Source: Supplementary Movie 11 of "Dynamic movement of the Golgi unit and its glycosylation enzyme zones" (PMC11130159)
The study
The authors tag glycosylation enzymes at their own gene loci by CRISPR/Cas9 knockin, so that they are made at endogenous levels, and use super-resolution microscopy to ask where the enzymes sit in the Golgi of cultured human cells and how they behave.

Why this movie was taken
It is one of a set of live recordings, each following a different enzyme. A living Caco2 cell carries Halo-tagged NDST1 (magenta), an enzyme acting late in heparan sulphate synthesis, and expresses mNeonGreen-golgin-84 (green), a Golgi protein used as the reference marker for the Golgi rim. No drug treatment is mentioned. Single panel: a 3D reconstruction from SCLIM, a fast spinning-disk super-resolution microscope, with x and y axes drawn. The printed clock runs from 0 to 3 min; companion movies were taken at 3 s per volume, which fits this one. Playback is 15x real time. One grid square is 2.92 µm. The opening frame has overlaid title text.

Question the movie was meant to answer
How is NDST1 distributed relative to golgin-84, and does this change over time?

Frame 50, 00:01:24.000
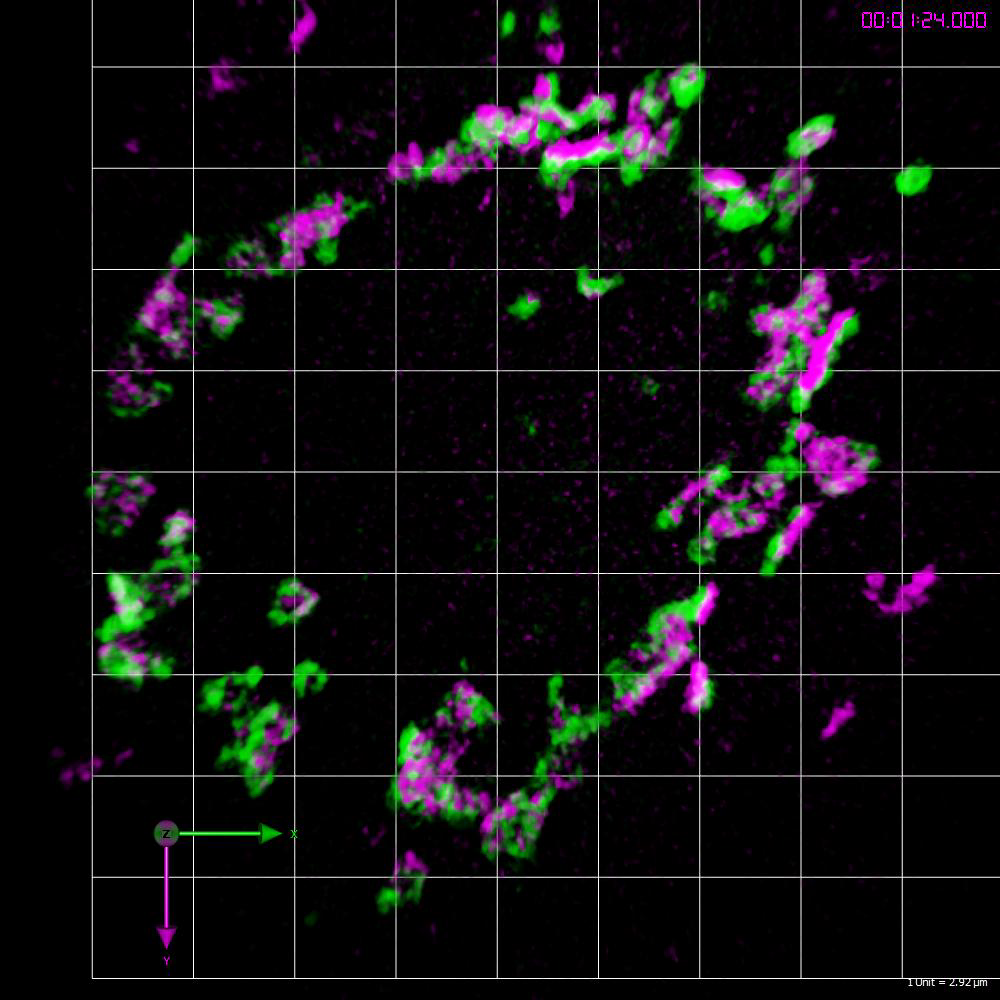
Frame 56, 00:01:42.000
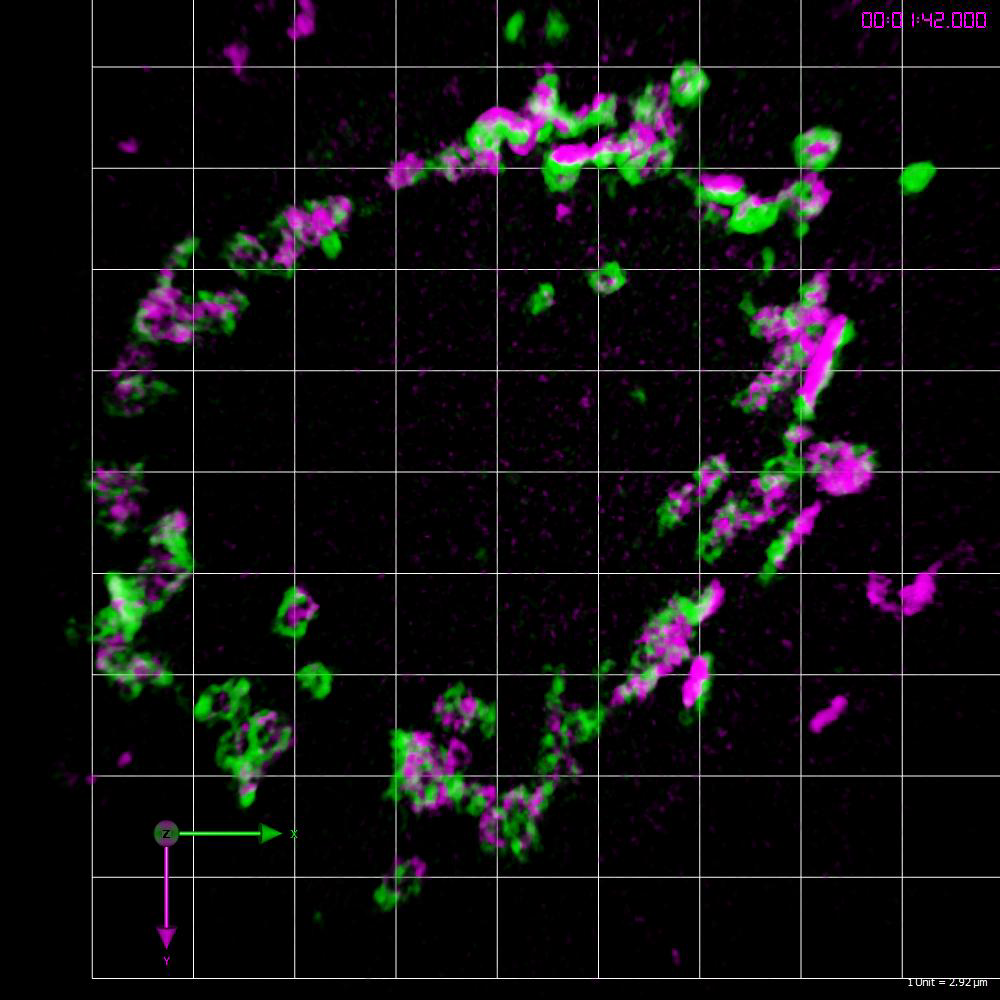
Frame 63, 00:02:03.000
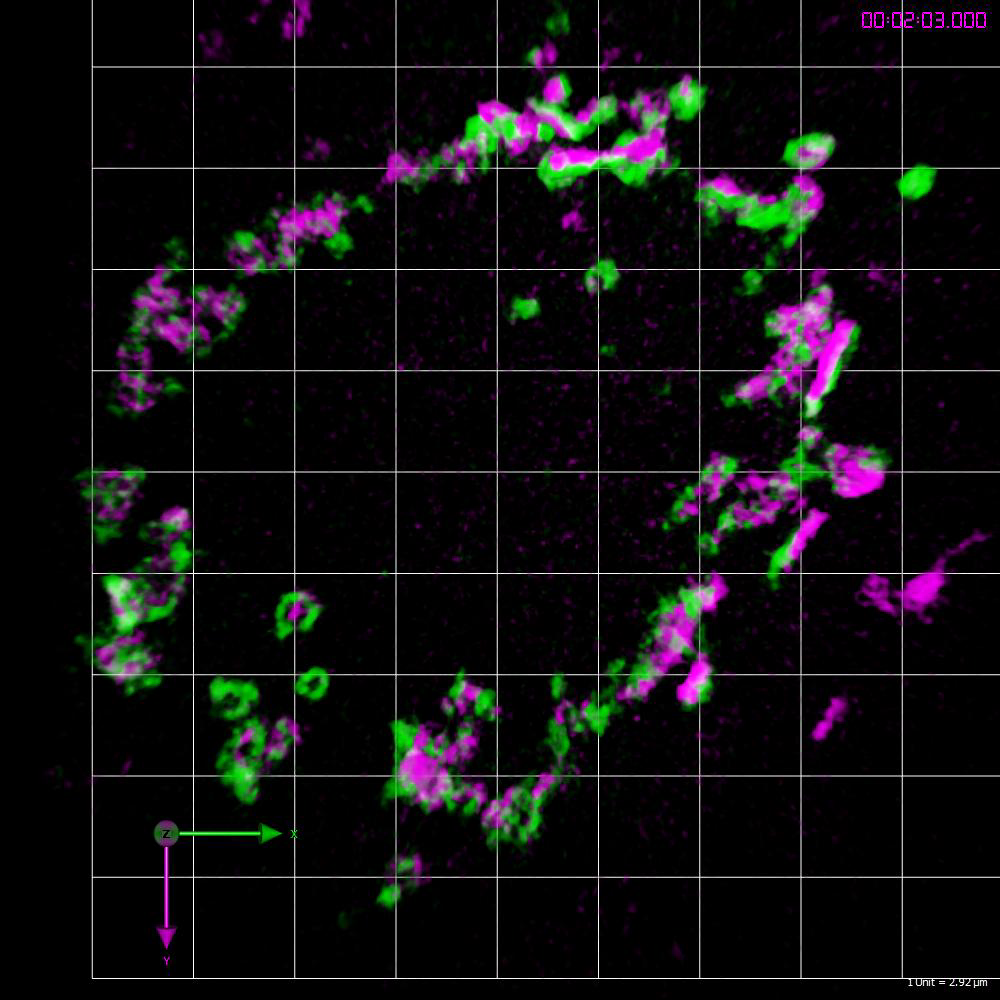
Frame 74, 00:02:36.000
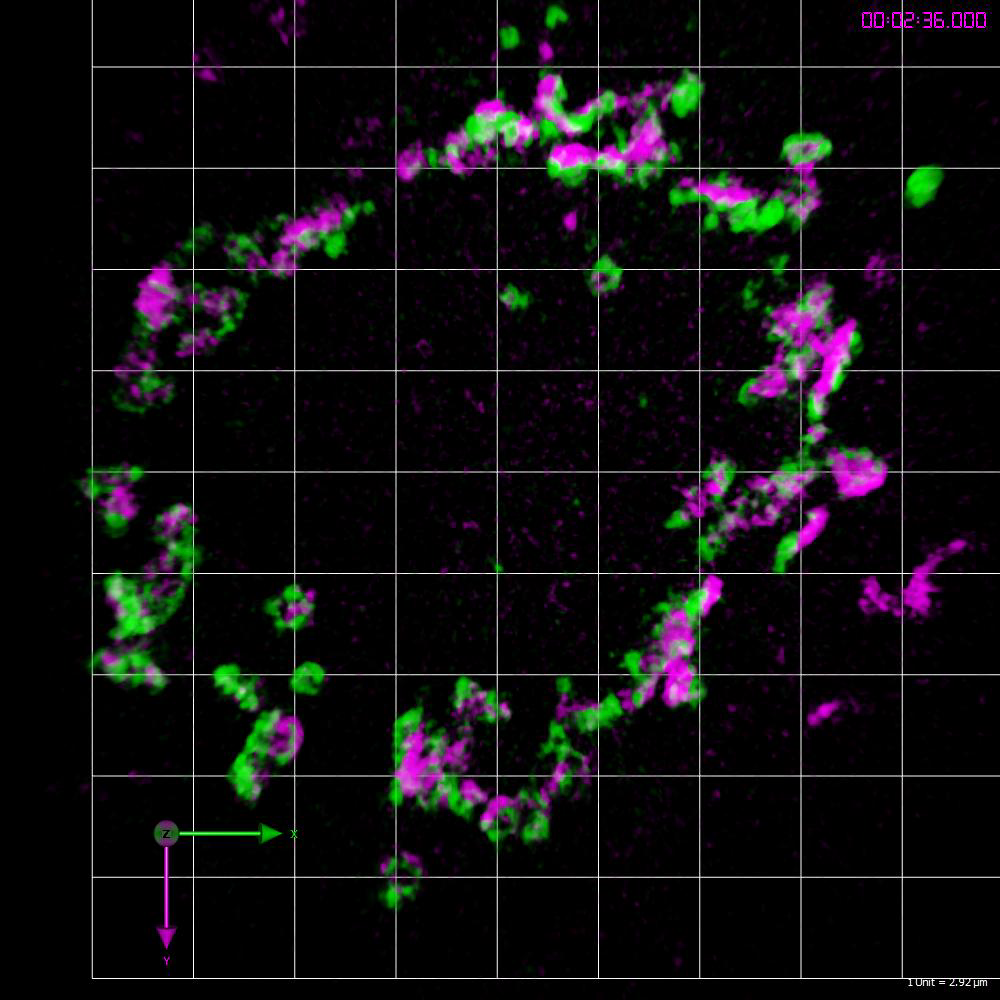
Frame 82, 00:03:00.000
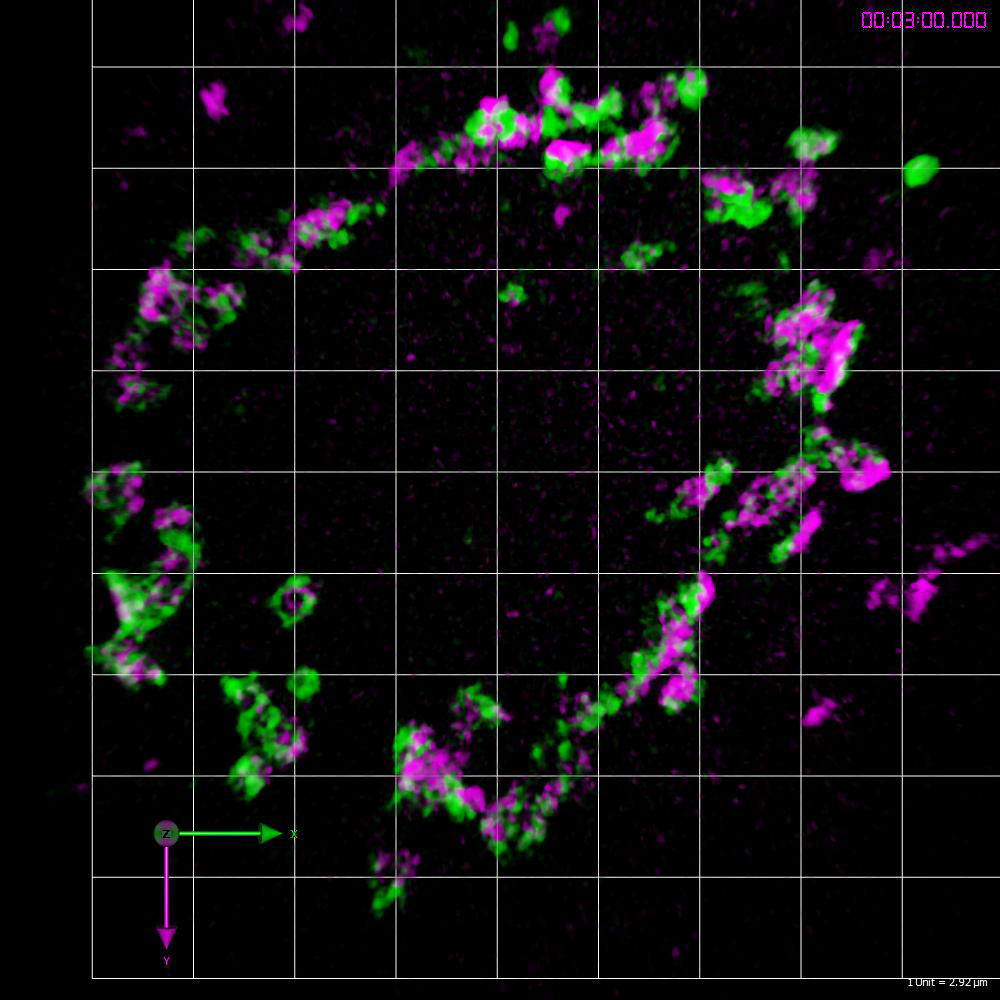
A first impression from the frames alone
Two Golgi units join into one NDST1 band, then part with NDST1 shared differently. Seen: the NDST1 plate extends toward the patchy unit from about 1:42, forms a nearly continuous band by 1:48-2:09, narrows to a golgin-84-rich neck by about 2:18-2:39, and is separate by 2:51. The plate ends shorter, and its neighbour holds more NDST1 than before. My notes recorded a fall of about a third and a rise of about a half with the total nearly steady. Golgin-84 stays on the nucleus-facing side throughout, so the zones appear preserved during contact. Inference: like zones may fuse with like zones, letting a membrane-anchored enzyme pass sideways between units. Tilt or overlap in depth could mimic this.

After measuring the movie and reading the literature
Two Golgi units briefly share an enzyme band
In one pair of neighbouring Golgi pieces in one living cell, the enzyme NDST1 looks joined into a single band for about 45 seconds before a gap reappears, but this single-view display cannot show whether the membranes fused or enzyme passed across.

The deciding tests, namely continuity in each z-plane, summed 3D NDST1 per unit and bleaching one of two touching units, cannot be run on this movie, and the displayed brightness, the only proxy for transfer, came out against it. What follows concerns one pair of units in one cell. 

In the upper arc a unit seen from the side shows NDST1 as a bright plate with golgin-84 beneath it, next to a patchier unit seen nearer face-on. A low-NDST1 gap lies between them from 0:00 to 1:39 and fills at 1:42. The lowest NDST1 level along the best connecting path averages 29-62 before and 151-165 after; it reaches 150 in 0 of 34 frames before and 9 of 15 bridged frames. The change is not all-or-none: three earlier frames reach 105-130, and 6 of 15 bridged frames are at or below 130. Around 1:51-1:54 NDST1 and golgin-84 run as parallel bands across both units. Golgin-84 already bridged them earlier. 

The parting flickers: open at 2:27-2:30, closed again, open from 2:51 to the end. In 5 of 6 open frames the gap is about 0.4-0.5 um nearer the plate than before; in the last frame it is not. The plate's saturated core shortens from 1.56 to 1.01 um. 

The altered shares are not established. Displayed NDST1 falls 18-24% in the plate and rises 51-56% in the neighbour, so the total rises about 16%. The neighbour began the film with a similarly high value, and golgin-84 in the plate region halves too. All 9 isolated objects change as much without joining. The neighbour turns toward edge-on as it "gains", and the films use an opacity rendering that does not sum over depth. A turning unit in Movie 9 shows swings of this size, though that measurement is loose. 

My reading is a transient contact that aligned two NDST1 layers. Membrane fusion (~40%) and net transfer (~25%) are inferred and untested. No repeat was found: 0 of 3 other pairs here and 0 of 5 other movies by eye, none of which shows NDST1. 

The source paper already reports fusion, separation and flickering partitions (Fig. 5) and, by FRAP, XYLT2 but hardly GALNT6 crossing between touching units (Fig. 7). It uses Movie 11 only for motion within a unit. Lateral fusion of like cisternae is an established idea. What is left as new is a single unproven NDST1 example of a known behaviour.

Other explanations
1) Display and tilt account for the change in shares (~60% for shares). Films are shown in Volocity "3D opacity" mode after median filtering and inverse-filter deconvolution, so brightness is not a sum over depth, and the plate is clipped. A Movie 9 unit with no marked contact swings from about 600 to 250 displayed units within ~10 frames around its edge-on phase; the mask there was loose, so this is indicative only. Against: tilt of the neighbour alone does not shorten the plate or move the gap. 
2) Overlap in depth without contact (~25-30% for the bridge). For: single view. Against: collinear and coherent in both channels, and golgin-84 already touched. 
3) Fusion, then fission at a new site, so the neighbour inherits the plate's tip (~25%). For: gap nearer the plate in 5 of 6 open frames, core a third shorter. Against: gain is twice the loss, starting level already high, isolated objects fluctuate as much, frame 82 gap position. 
4) The plate shrinks or rotates by itself and the neighbour slides or spreads left (~30% for the shortening). The second upper-arc plate changes 131 to 195 to 130 with no lasting bridge (bottleneck 0-55). Golgin-84 falls in the plate region too. 
5) Bleaching or drift: unlikely; whole field nearly flat, plate's left edge stays at 549-555 px.

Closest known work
PMC11130159 (opened, the source; nearest): same system. Reports unit fusion and separation, flickering partitions, and XYLT2 passing between touching units by FRAP, argued to even out enzyme amounts. Left as new: one unproven example with NDST1, in which the enzyme layer itself looks joined and then parts. 
PMC6713163 (opened, passages only): review; stacks tether and fuse laterally through stable or transient tubules, commonly said to join like cisternae, though different levels may connect; lateral enzyme mobility is held to ensure correct glycosylation. Same concept, no live event. It cites Puthenveedu et al. 2006 (not opened; not found) on GM130/GRASP65-dependent lateral fusion and even enzyme distribution. 
PMC3787390 (abstract only): exchange of enzymes between separate Golgi, attributed to COPI vesicles; a different route. 
PMC6294550 (abstract only): enzymes in cisternal interior, trafficking machinery at rim; bears on face-on versus side views. 
PMC3397496, PMC8999060 (abstract only): kiss-and-run models of transport through the Golgi. 
A search for NDST1 live imaging in the Golgi returned no inter-unit transfer.

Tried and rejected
Constant-total test for transfer: failed (sum up ~16%; gain twice the loss; all 9 isolated objects vary as much; golgin-84 falls too). Bleaching, drift, spliced frames: rejected. Neighbour pairs as controls: 2 pairs with plate 2 never bridge (maximum 55), the long plate and its neighbour stay bridged at 60-220, so the measure separates open from closed pairs, but 0 of 3 switch. Movie 9 tilt control: fixed window with loose mask, noisy frame to frame, indicative only. Gap-position trace kept the grid line at x 598 and has one contrary frame, 82. 3D continuity, summed 3D intensity and NDST1 bleaching cannot be tested from one rendered view.

